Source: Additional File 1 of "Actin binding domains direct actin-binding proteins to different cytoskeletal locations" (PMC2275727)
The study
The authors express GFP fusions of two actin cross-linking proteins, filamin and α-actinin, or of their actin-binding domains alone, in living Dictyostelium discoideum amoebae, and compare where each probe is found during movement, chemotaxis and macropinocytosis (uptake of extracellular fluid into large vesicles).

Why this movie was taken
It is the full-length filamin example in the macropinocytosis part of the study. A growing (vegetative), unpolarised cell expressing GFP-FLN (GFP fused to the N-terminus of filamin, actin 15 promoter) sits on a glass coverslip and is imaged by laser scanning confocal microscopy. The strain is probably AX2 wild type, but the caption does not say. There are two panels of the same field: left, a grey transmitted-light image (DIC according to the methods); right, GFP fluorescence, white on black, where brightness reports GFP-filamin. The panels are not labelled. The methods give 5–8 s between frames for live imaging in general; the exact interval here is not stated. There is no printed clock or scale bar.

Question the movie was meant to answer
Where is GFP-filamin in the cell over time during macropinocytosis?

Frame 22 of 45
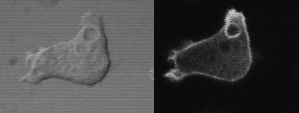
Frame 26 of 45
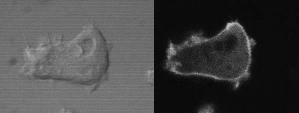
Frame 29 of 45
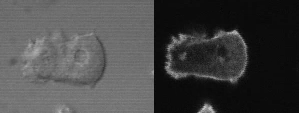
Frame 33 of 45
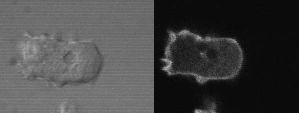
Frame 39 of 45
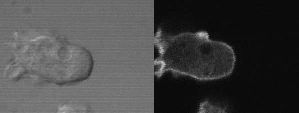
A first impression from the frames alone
A second, localised filamin patch beside the bare macropinosome: a possible late endosomal actin domain. Seen: after the coat has gone (about 26), a filamin patch appears beside the vesicle (29), weakens (31-32), returns as a compact streak (33), looks like short streaks at 34, and is gone by 36. It stays next to the vesicle as the vesicle moves inward and never surrounds it. Established: in Dictyostelium, WASH and Arp2/3 build actin patches on young macropinosomes after the uptake coat is lost, supporting retrieval of surface proteins. Inference: the place, timing and patchy form fit such a domain, which would mean filamin also joins endosomal actin, not only cortical and cup actin. A ventral actin focus, membrane fold or nearby vesicle in the plane is an alternative.

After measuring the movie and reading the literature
Filamin spots beside a freshly uncoated fluid vesicle
In one cell, small filamin spots flashed twice beside a newly swallowed fluid vesicle after it lost its coat; they may be the local actin already known on maturing vesicles, but the movie cannot show that they sit on the vesicle or contain actin.

What could not be tested comes first: there is no z-stack, actin or WASH marker, and no second GFP-filamin macropinosome followed past coat loss. Everything below concerns one vesicle in one cell.

Dictyostelium swallows fluid in actin-built cups; the new vesicle keeps an actin coat for about a minute and then sheds it. GFP-filamin marks that coat here, and the reader asked whether it returns as a local patch.

A signal is there. A detector limited to deep cytosol finds spots beside the vesicle in frames 29, 30, 33 and 34, nearly twice cytosol level in 29, 30 and 33. The same detector finds the uptake coat, so it sees a known case. Frames 31, 35 and 36 are blank, 32 is marginal, and 29 only just passes.

The description needs correcting. The spot is below the vesicle at 29, left-below at 30 and left at 33; it shifted 11 pixels from 29 to 30 while the vesicle shifted 2-3. That suggests separate flashes, not one patch on one face. At 33-34 it lies in the notch between two dark bodies. The brightest interior spot of the movie is elsewhere, at the left end in 27-30, after an infolded edge. So 2 of 3 interior episodes are beside the vesicle; with the adjacent zone about a fifth of the searched area, chance gives this about 9% of the time. That is suggestive only.

I favour brief local actin at the vesicle, bound by filamin, at about 45%. Place and time are seen; actin, membrane contact and WASH are untested. The main rival is cortex or a fold entering the plane; next is a docking or fusing vesicle, since late macropinosomes surround and fuse with new ones.

Other movies do not settle it. The actin-binding-domain movie has weak isolated spots, one near dark vesicle-like minima; the alpha-actinin movie could not be decoded; the chemotaxis movies show no trackable new macropinosome.

The source paper's Figure 5A shows this cell but stops at 64 s, before the spots. Its text reports coat loss, plus weak filamin labelling of large vesicles taken as pre-exocytic. A published account places WASH at early and late phases of vesicle maturation; the primary early-phase paper was not available. Filamin on such actin would be an expected, modest extension, and one vesicle cannot establish it.

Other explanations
Cortex, ventral focus or dorsal fold crossing the single optical plane (30%): for - the left-end focus follows an infolded edge in 25-27 and shows that such interior spots occur away from this vesicle; the spots jump rather than travel with the vesicle; against - two of three episodes are at the vesicle and no fold is evident in DIC there. Small coated vesicle or neighbour docking or fusing (15%): for - notch position at 33-34, vesicle outline indented/irregular in 26-28 beside another dark body, and late macropinosomes gather round new ones from 25-30 s and fuse (PMC8980073); against - no ring or lumen resolved. Uptake-coat remnant re-entering focus (8%): for - last arc and frame-29 spot are both on the lower side; against - blank 26-28 and side change. Noise/display artefact (2%): unlikely for 30 and 33; 29 and 32 alone would be weak. Propelling comet: not favoured, as the spot is on the side toward which the vesicle moves, but the whole cell also moves left and I did not correct for that.

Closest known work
Nearest opened: PMC2275727 (source): same cell and probe, uptake coat plus weak labelling of vesicles taken as pre-exocytic; left as new is only focal spots about 90-130 s after closure (timing from my frame match). PMC6177004 (passages opened): states that WASH acts in an early macropinosome recycling phase and a late neutralisation phase; passages found say nothing on filamin. PMC5450189 (passages opened): Lifeact and Arp2/3 on lysosomes/post-lysosomes and at exocytosis; later stage, no filamin in those passages. PMC8980073 (opened in part): late macropinosomes surround and fuse with new ones; no filamin. Buckley 2016 PMC5056073: tried, not available, so the most relevant primary paper was not read. PMC3380866 and PMC5927470: abstracts only, actin domains or patches on endosomes/vacuoles in other systems.

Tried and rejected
Saturation, duplicate frames, noise: not the cause for 30 and 33. One persistent patch on one face: rejected by positions. Chance proximity: NOT rejected (p about 0.09 on 2 of 3 episodes; my earlier 4% ignored the third, distant episode). S2 control: the automatic mask failed after frame 15; a hand-placed circle gave weak foci in frames 14, 21 and 23 only. The frame-14 focus (244,70; z 3.9) lies 6-9 px from two dark minima, so I withdraw the statement that none is near a vesicle; it is one frame and below the main threshold. Frame 23 (z 4.1) just passes it. S2 neither supports nor refutes. Vesicle tracking is loose in 26 and 31, where the dark centre is indistinct or jumps.

